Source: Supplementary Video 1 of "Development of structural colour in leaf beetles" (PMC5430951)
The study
The authors follow the green dock leaf beetle, Gastrophysa viridula, from egg to adult. They use photographs, synchrotron X-ray microtomography, electron microscopy and light spectroscopy with optical modelling to study how the layered, colour-producing cuticle of the hardened forewings (elytra) forms.

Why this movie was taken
It is part of the basic description of the life cycle, and covers the molt from larva to pupa. The beetles come from adults collected in Cambridge, England, and reared in the lab on dock leaves; no treatment is described. It is a single-panel colour time-lapse of whole animals: two dark larvae on a piece of leaf in a round clear dish. There is no fluorescent marker, so colours are those seen by the camera. The footage covers 6 hours; no clock or scale bar is visible in the frames checked, and the frame interval is not given. Many frames are repeats (about 423 of 911 are distinct). The blue disc at lower right is not explained.

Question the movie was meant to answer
What changes can be seen from outside in the animals' shape, colour, movement and position during this molt, and over what time?

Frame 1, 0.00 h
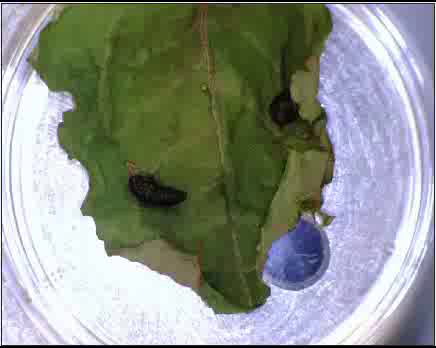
Two green dock leaf beetle larvae, probably in or near their last instar, are about to be followed through the molt to the pupa. The larva is a feeding stage, its soft, flexible body wall carrying dark, hardened plates. In beetles generally, ecdysone drives this molt once juvenile hormone has fallen. The epidermis detaches from the old cuticle and secretes pupal cuticle beneath it, while molting fluid digests the inner layers of the old one. Muscle contractions and blood pressure then split the old skin along the back of the thorax and work it backward. The wing buds, including the future elytra, come to lie outside the body at this molt; the layered cuticle that produces the adult's colour is made later. The movie tests when these hidden steps become visible as changes in movement, shape and colour.

Both animals still wear an intact, dark larval cuticle, with no split or pale pupal surface visible. The larva on the open blade is elongated, slightly bent and tapered toward one end; the other is compact beside the damaged, folded leaf margin, either curled or partly hidden. One frame cannot show whether either has stopped feeding or entered the quiescent prepupal phase, nor whether new cuticle already lies beneath the old.

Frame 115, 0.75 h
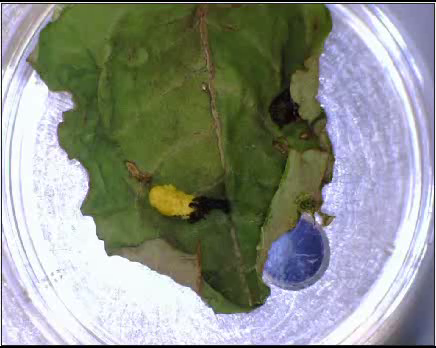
The larva on the open blade sheds its skin and becomes a pupa. Its dark cuticle is whole through 0.54 h. Between 0.55 and 0.59 h the rear of the skin collapses into a narrow tail, the mid-body thickens, and yellow first shows between its plates: the abdomen is probably pulling forward out of its old cuticle and driving blood toward the thorax. The front then opens at about 0.59 h, roughly half the pupa is bare within three minutes, and by 0.75 h the old skin is a crumpled sleeve at its rear. In a moth, peristaltic waves starting at the last segment likewise push the old cuticle back until the thorax splits (PMC8950211). In another leaf beetle, silencing the receptor for ecdysis-triggering hormone leaves most prepupae wrapped in the larval skin (PMC7736071), so that hormone probably acts here too.

Shedding in minutes is far too fast to build a cuticle, so the pupal cuticle already lay beneath and this was a late prepupa at the start. The dark pigment leaves with the larval plates; the yellow probably comes from blood and fat body showing through untanned cuticle. The pupa and the skin's empty tail swing to new angles between 0.63 and 0.75 h, suggesting abdominal wriggling. The second larva remains dark and unsplit, so the two molts are not synchronous.

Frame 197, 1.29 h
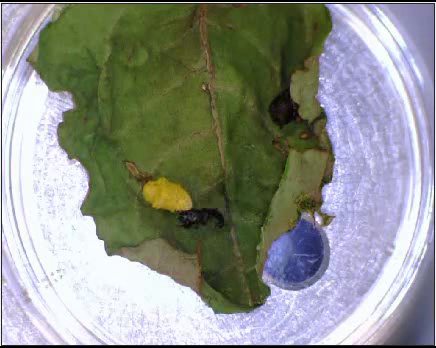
The pupa works its rear end out of the larval skin more slowly than it bared its front. Most of the body was exposed within minutes, but the tapered abdominal tip takes about another half hour. The body first shortens and widens: by 1.0 h it is about a tenth shorter and a fifth wider than at 0.70 h, probably as muscles draw it in and blood pressure spreads the soft cuticle into the oval pupal form, although some rolling could add to the change. The skin then slips back in one step at about 1.09 h, baring more of the tip. In a second step, between 1.28 and 1.29 h, it drops to one side, and the pale tip lies free of it.

These sudden steps, separated by many minutes of little change, suggest that bursts of abdominal contraction drive this stage. In insects generally, the cuticle linings of hindgut and tracheae are also drawn out, which could slow it and could still tether the skin out of view.

The pupa remains yellow, with no clear tanning. The second larva shows no split.

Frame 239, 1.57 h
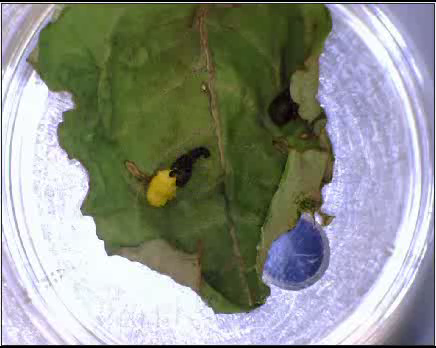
The new pupa moves in short bursts separated by rest, and its old skin stays with it. Between 1.29 and 1.31 h its long axis swings by about 65 degrees and its outline becomes two-lobed, the smooth, bared abdomen now lying beside the skin rather than in it. It then lies almost still for about fifteen minutes, until a second turn between 1.56 and 1.57 h carries the whole skin to a new position against its rear end. The leaf stays put, so a knock to the dish is unlikely. A pupa's legs and wing buds cannot walk it, so abdominal muscles probably bend and twist the body, perhaps in a last effort to shed the skin or in response to touch. In a darkling beetle, a light touch on a pupa's appendages triggers abdominal rotation that can turn the whole body (PMC3637043).

The skin stays in contact with the pupa through both turns, which suggests that something still joins them, although a loose skin could be dragged.

The pupa stays yellow, so tanning is still not visible. The second larva remains dark and unsplit.

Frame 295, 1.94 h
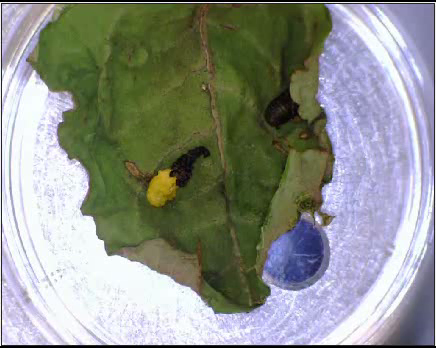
The new pupa goes quiet while the second larva begins to move. From 1.57 to 1.94 h the pupa and its crumpled larval skin hold nearly the same position, so the earlier turning was a passing burst of activity. The skin lies against the pupa's rear end and hides the abdominal tip, so I cannot tell whether the two are joined. In some related leaf beetles the pupa stays anchored in its last larval skin, so my idea of a "last effort to shed" it may be wrong: keeping the skin could be the normal end point.

The second larva, still beside the folded margin, shifts slightly by about 1.7 h and more clearly between 1.88 and 1.94 h, when its body extends farther from the fold and fine banding shows on its dark back. Its muscles are probably turning or stretching the body, bringing plates and the membrane between them into view. This could be pre-molt movement or simple repositioning; no split shows.

The pupa remains yellow, with no tanning visible more than an hour after exposure.

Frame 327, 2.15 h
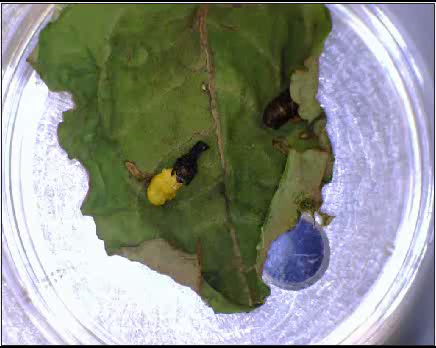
The pupa makes one brief turn and then rests again, so its quiet spell after 1.57 h was a pause between bursts. Between 2.01 and 2.04 h its old skin changes from a hooked shape to a nearly straight one with a broad front and narrow tail, then holds that shape through 2.15 h. The pupa itself barely changes place. Abdominal muscles probably rolled the body about its long axis, turning the curved skin so that it is now seen from another side; a tug that straightened the skin is also possible. The skin moves with the body again, which favors some remaining link. However, a thin yellow point now shows beside the skin's broad front. If that is the abdominal tip and not an appendage, the skin lies against the rear end without covering all of it.

The second larva is nearly still until about 2.15 h, when it shifts slightly and its banded back looks a little browner. That may be stretching of the membrane between plates or just a change of angle. It has not split, and the pupa is still yellow and untanned.

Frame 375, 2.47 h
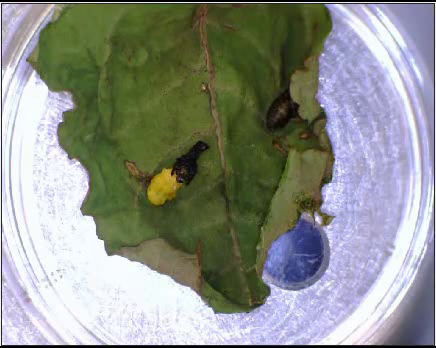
The second larva, still in its larval skin, is now the active animal, while the pupa rests. The larva turns slightly by 2.25 h, swings back by 2.31 h, and in less than a minute just before 2.47 h takes a steeper angle with a narrower, more tapered outline and a paler brown, banded back. Its steady position beside the fold suggests that body-wall muscles are bending or rolling it in place rather than the legs walking it away. Contraction could also narrow the visible part by pushing blood toward the hidden end, as happens before ecdysis in many insects, but a roll that shows a different side would look the same. No split or yellow pupal surface is visible, so I cannot say that shedding has begun.

The pupa and the skin against its rear end hold their position throughout, a longer rest after the brief turn near 2.04 h. It is still yellow nearly two hours after exposure, so any tanning is too slow or too slight to see here.

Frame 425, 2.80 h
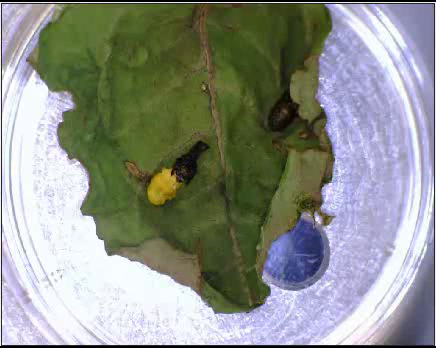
The second larva makes quick, reversible adjustments and does not start to shed, while the pupa stays at rest. The narrow, pale outline seen at 2.47 h is gone within about a minute, and the exposed part is broad and dark again by 2.50 h. A milder narrowing near 2.65 h also relaxes, and by 2.80 h the exposed part is rounded, its bands still visible and its place beside the fold unchanged. Such rapid reversals fit body-wall muscles bending or rolling the body. They weaken my suggestion that the narrowing was blood being pumped toward the hidden end at the start of ecdysis, which should build toward a split. In the first animal most of the old skin came off within minutes, so a quiet exterior does not rule out a molt soon; new cuticle could already lie beneath this one.

The pupa and the skin beside it do not move. It is no darker than it was an hour earlier, so tanning is still not visible more than two hours after exposure.

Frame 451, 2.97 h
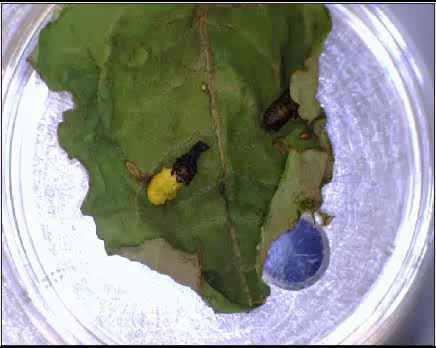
The second larva stretches and bends again but has not begun to shed. It shifts by 2.82 h, then changes little until about 2.94 h. By 2.97 h its exposed end reaches farther from the fold, and its body lies at a shallower angle. The exposed end tapers and carries the segment bands, so it is probably the abdomen, with the head and thorax beside the fold. The part by the fold keeps its place, so body-wall muscles are probably swinging and lengthening the abdomen while the front stays put. Leaf beetle larvae that settle to pupate hold on with an anal organ, but an abdominal end that moves this freely cannot be gripping the leaf firmly. The pale cross-bands on its back are clearer again, as expected if the soft membrane between plates is being stretched, though a small roll toward the camera would also expose them. This back-and-forth suits a prepupa or a disturbed resting larva equally well. No split or yellow surface shows.

The pupa and the skin against it stay still and yellow, extending the rest that followed the turn near 2.04 h to almost an hour, with no clear tanning.

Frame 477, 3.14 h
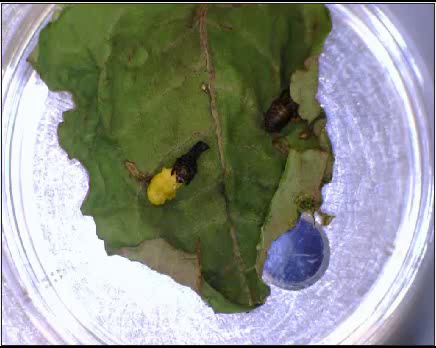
The second larva eases partly back from the stretch it made at 2.97 h and still does not shed. It holds that posture at first, then from about 3.05 h its exposed end tilts gradually to a slightly steeper angle, while the part beside the fold stays put. The shift is small and slow, so the body-wall muscles are probably relaxing or gently bending the abdomen, which is the freer end, with the head and thorax by the fold. Its banded back remains whole, with no split or yellow surface, and the movement does not build from one bout to the next as a shedding program would be expected to. New cuticle may still be forming or waiting underneath, but nothing outside reveals it.

The pupa does not visibly change. It has now rested for more than an hour with the larval skin against its rear end, so it is not working to throw the skin off. A retained skin may be the end point of this molt, but rest alone does not show that the two are joined. It remains yellow, without clear tanning, about two and a half hours after exposure.

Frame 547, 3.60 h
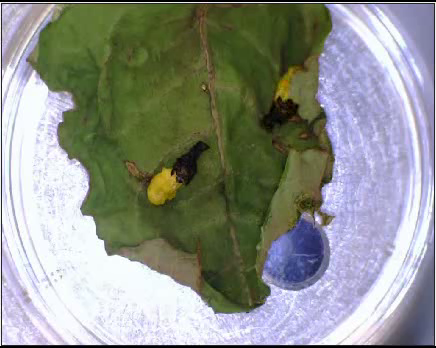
The second larva now sheds its skin, repeating the first animal's fast molt about three hours later. Its banded abdomen still bends slightly at about 3.2 and 3.35 h, and its back is whole at 3.45 h. By 3.48 h the exposed rear draws in, and by 3.51 h the end of the skin is a dark, empty tail while yellow shows between the plates near the leaf flap. Yellow body then appears at the flap end by 3.59 h, and by 3.60 h a slender stretch of it extends from the crumpled skin. As in the first animal, the abdomen probably pulls forward out of its cuticle, pushes blood into the thorax until the skin opens there, and then works it rearward. That places the head toward the flap and the abdomen at the exposed end. Rear collapse came about five minutes before the front was bare, so it is the earliest outward warning; the bending before it gave little. Such speed again means the pupal cuticle was already made.

The first pupa remains still and yellow, with its skin against its rear end, about three hours after exposure.

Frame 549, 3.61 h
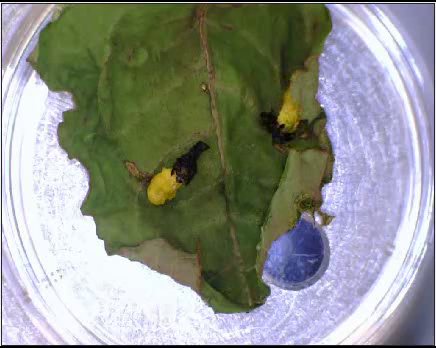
The second animal's molt goes in jerks rather than as one smooth slide out of the skin. In under a minute the new pupa drops back about half the length of its visible body toward the fold. Its exposed part shortens and broadens near the skin, while its upper end draws back along the leaf flap. Abdominal muscles are probably shortening or twisting the body, and the blood they displace would widen the soft, untanned cuticle. A passive slip after the pupa loses its hold, or a turn that shows another side, could look similar.

The larval skin crumples and turns too, its empty tail swinging round, and now lies over part of the folded leaf. The skin therefore has no firm grip on the leaf that could hold the rear while the body advances. The pupa looks narrow at the flap end at least partly because the flap covers its side; the skin opened there, so that end is still best read as the front. The skin still touches the pupa, so shedding is probably unfinished.

The first pupa remains at rest, so this burst belongs to the molting animal and not to a shake of the dish.

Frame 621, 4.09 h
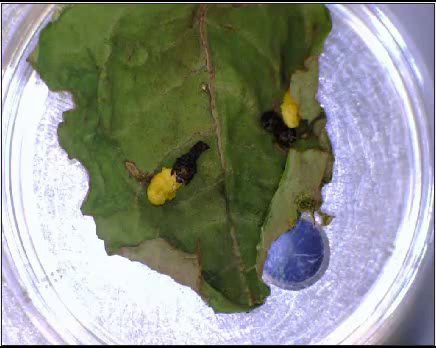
The second pupa passes from the burst of shedding into a slower phase of repositioning, then nearly settles. From 3.64 to 3.68 h the larval skin lies crosswise over the pupa's lower end; within a minute, by 3.69 h, it flips alongside and the lower end slides clear of it. The body shortens again by about 3.8 h, and from 3.93 h shifts only slightly. Abdominal muscles are probably still flexing the body. The exposed part becomes a smoother oval, as the first pupa's did, probably as blood pressure spreads the soft cuticle, although a roll could show a smoother side.

The crumpled skin then gathers into a compact, curved mass, which suggests the pupa is working against it. By 4.09 h it lies beside and below the pupa's lower end and does not cover it, much as the first animal's skin once lay beside its bared tip. It may be loose or joined out of view, so retention as the normal end point remains unproven.

The first pupa rests with its skin in place. Both stay yellow, without clear tanning.

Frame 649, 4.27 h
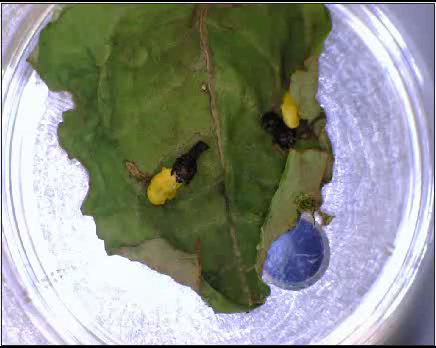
Both pupae now rest, so the second animal's slow repositioning has given way to a quiet phase. From 4.09 to 4.27 h, its yellow body stays beside the fold and its larval skin stays bunched against the lower end, with no shift large enough to count as a turn. Its abdominal muscles have probably stopped their strong shedding contractions, about 40 minutes after the yellow body first appeared. The first pupa turned again after similar pauses, so this rest need not mean the molt program is over. Nor does it show whether the skin is still attached, because a loose skin would also lie still beside a motionless pupa.

The first pupa keeps its skin against its rear end and remains yellow more than three and a half hours after exposure. Cuticle can harden without darkening much, so the unchanged colour rules out obvious pigmentation but not hardening.

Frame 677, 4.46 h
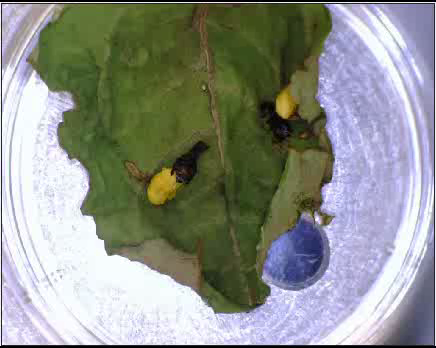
The second pupa breaks its rest with one quick movement and then goes quiet again, showing the same burst-and-rest pattern as the first. Between 4.31 and 4.33 h, in little more than a minute, its visible body becomes shorter and broader and its lower end draws away from the torn leaf below. It then holds nearly the same posture through 4.46 h. Abdominal muscles probably flexed or rolled the body; a roll alone could account for the shorter outline by showing another side.

The larval skin shifts in the same direction during the same burst and stays against the body. That favors a remaining link, but a loose skin could also have been pushed or dragged along. The burst comes about three-quarters of an hour after the yellow body appeared, roughly when the first pupa also turned, so it may be a late part of the molt, although two animals are too few to establish a schedule.

The first pupa stays still, and neither visibly darkens.

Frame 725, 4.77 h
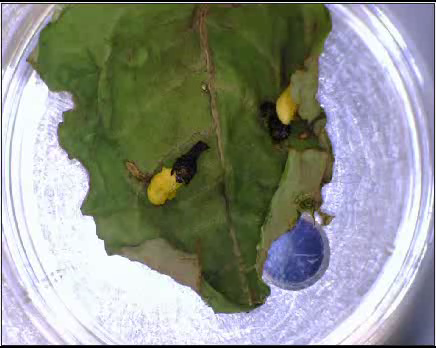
The second pupa rests for more than twenty minutes, then makes another quick movement, so the burst near 4.33 h was not its last. It holds nearly the same posture until 4.75 h. By 4.77 h its visible body is about a tenth longer and more tapered below, and its lower end reaches farther down over the larval skin, partly undoing the earlier shortening. Abdominal muscles probably straightened or rolled the soft body. The edge of the leaf flap beside it looks different too, so the pupa may have pushed the flap, or the flap may now hide a different part of its side.

The skin changes little while the body moves across it. That weakens the case for a tight attachment, though a flexible link at a hidden tip would allow the same motion.

The first pupa and its skin stay still, which argues against a jolt to the dish. It remains yellow about four hours after exposure, without clear darkening.

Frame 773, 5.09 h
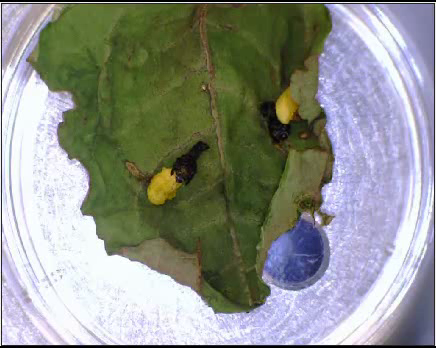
Both pupae rest through this interval, with no turn or skin movement large enough to count as an event. The second pupa keeps the longer, tapered posture it took by 4.77 h, its lower end still over the bunched larval skin, so its abdominal muscles have probably been quiet for about twenty minutes. Its earlier pause was at least as long, so this could be another gap between bursts. The timing also fits activity dying down: the first pupa's last clear turn came about 1.4 hours after its yellow body appeared, and the second's latest came at about 1.2 hours. Two animals cannot show whether that is a fixed schedule.

The first pupa has now been still for about three hours, its skin still against its rear end. It remains yellow nearly four and a half hours after exposure and is no darker than it was two hours earlier, so visible darkening is still not established.

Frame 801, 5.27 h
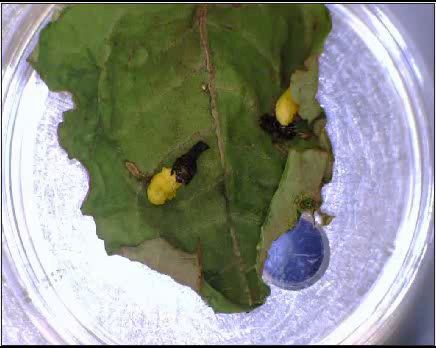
The second pupa breaks its rest with another short burst, and this time the old skin moves more than the body. Between 5.15 and 5.18 h, the bunched larval skin swings from a steep position alongside and below the pupa to lie more crosswise under its lower end, then stays there through 5.27 h. The yellow body keeps nearly the same place and outline. Shed skin has no working muscle, and drying should curl it more gradually, so the pupa's abdominal muscles probably rolled the body or flicked a hidden tip. This strengthens the case for a remaining attachment, although the body could have pushed a loose skin.

The first pupa made a similar skin-turning movement about 1.4 hours after exposure; this one comes at roughly 1.6 hours. My suggestion that the second animal's activity was already dying down was premature.

The first pupa and its skin stay still, and neither pupa clearly darkens.

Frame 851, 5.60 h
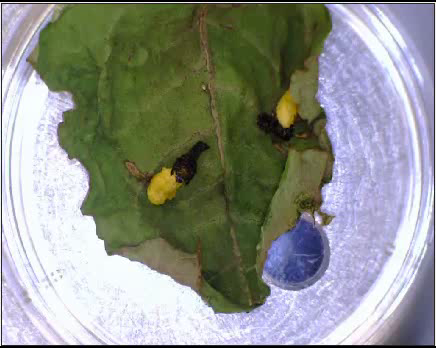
The second pupa makes one more small movement and otherwise rests, so its muscles remain intermittently active almost two hours after the yellow body appeared. It lies nearly still until 5.44 h. By 5.49 h its lower end looks narrower and reaches slightly farther over the larval skin, while the skin shifts a little outward along the leaf; both then stay put to 5.60 h. Abdominal muscles probably extended or rolled the body slightly, pushing or dragging the skin.

The lower end tapers toward the skin, which agrees with its being the abdomen, as the order of shedding suggested, though a roll or the flap could alter the outline. The last four movements came about 26, 25 and 16 minutes apart, too few to call a rhythm.

The first pupa stays still, with its skin against its rear end. It remains yellow about five hours after exposure, without clear darkening.

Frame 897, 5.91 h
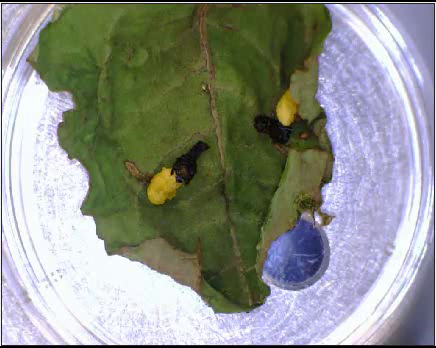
The second pupa makes another brief movement and again shifts its old skin more than its own body, so it remains active over two hours after the yellow body appeared. Between 5.74 and 5.78 h the larval skin turns, looks thicker and moves slightly outward, while the pupa's lower end draws back a little. Both then rest through 5.91 h. Abdominal muscles probably shortened or rolled the body, turning the skin with its tip; repeated coupling favors attachment, but pushing a loose skin is not excluded.

This movement follows the last by about 18 minutes, so the bouts are not yet spacing out. The first pupa's last clear turn came about 1.4 hours after exposure, so the animals differ in how long they stay restless, perhaps because the second lies against a leaf flap.

The first pupa stays still, with its skin against its rear end, and remains yellow more than five hours after exposure. Baring most of the body took minutes, but clear darkening did not appear within hours.

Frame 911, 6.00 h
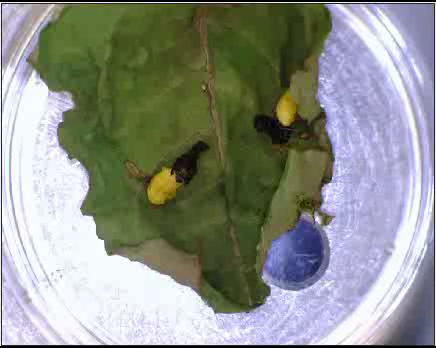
Both pupae rest as the movie ends, with no turn of the body or movement of the old skin from 5.91 to 6.00 h. The second pupa has been still for about 15 minutes, no longer than its earlier pauses, so its abdominal muscles may only be between bursts. Both bodies look slightly smoother and the skins more uniform, but image compression blurs these last frames, so this is not evidence of swelling or tanning.

Both animals bared most of the body within minutes, about three hours apart, then moved intermittently for one to two hours or more. The old skin still lies against the rear end of each, and in neither can a join be seen, so whether it is worn, tethered or only resting there stays open. Both are still yellow, about 5.4 and 2.4 hours after exposure. The cuticle may be hardening unseen, but clear darkening must come later, if at all.

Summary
At this molt the animal sheds a dark larval cuticle from a pupal cuticle that must already lie beneath it, since exposure takes only minutes. In insects generally, ecdysone starts the preparation, and ecdysis hormones release the muscle contractions and blood pressure that split and move the old skin. The hormones and pressure were not seen, but both animals showed the same outward order: the rear of the skin emptied, yellow showed between the plates, and the front came bare.

The first larva was whole until 0.54 h, its skin collapsed at the rear from 0.55 h and opened in front at about 0.59 h, and about half the pupa was bare by 0.63 h. It shortened and widened, freed its abdominal tip in steps until 1.29 h, turned in short bursts until about 2.04 h, and rested to the end with the skin against its rear end.

The second larva bent and stretched between about 1.7 and 3.4 h, without a steady build-up. Its skin emptied at the rear by 3.51 h and yellow appeared in front by 3.59 h. It moved in brief bouts until about 5.78 h. Both pupae stayed yellow, with no clear darkening.

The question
The movie answers this partly. It clearly shows a dark, plated larva (0.00 h) become a yellow pupa with a crumpled skin at its rear (2.15 h), and a second animal in mid-shed (3.60 h). Most of the body is bared within about ten minutes, the tip is freed over roughly another half hour, and intermittent turning lasts one to two hours or more. Neither animal travels far; both turn close to where they began (4.77 and 6.00 h).

The start of the prepupal stage and the wing buds are not resolved. The opening of the skin is caught in the first animal, but not the line along which it splits. A leaf flap hides part of the second animal, and two animals give no reliable schedule.

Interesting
The first pupa keeps its larval skin against its rear end for more than four hours, although its abdominal tip was bare of skin at 1.29 h. The skin turned with the body, so I suspect a link, but none is visible. In related leaf beetles, larval glands make defensive secretions, so a retained skin might protect or anchor the pupa. Close imaging of the tip, and removing the skin before exposing pupae to predators, would test this.

Both pupae move in short bursts separated by rest, the second for about two hours. The bouts are clear; their cause is not. They could be the end of the ecdysis program, or a response to touch by skin or leaf, since touch makes darkling beetle pupae rotate the abdomen (PMC3637043). Filming many isolated pupae, with and without gentle touch, would separate these.

The first pupa is no darker about 5.4 hours after exposure than when it emerged. In the study's second movie, two late-stage animals that do not emerge are still mostly yellow to amber, and one that does becomes black, so the dark colour probably belongs to the adult cuticle and the pupal cuticle may harden with little pigment. Stiffness measurements and calibrated colour imaging over the whole pupal stage would test it.

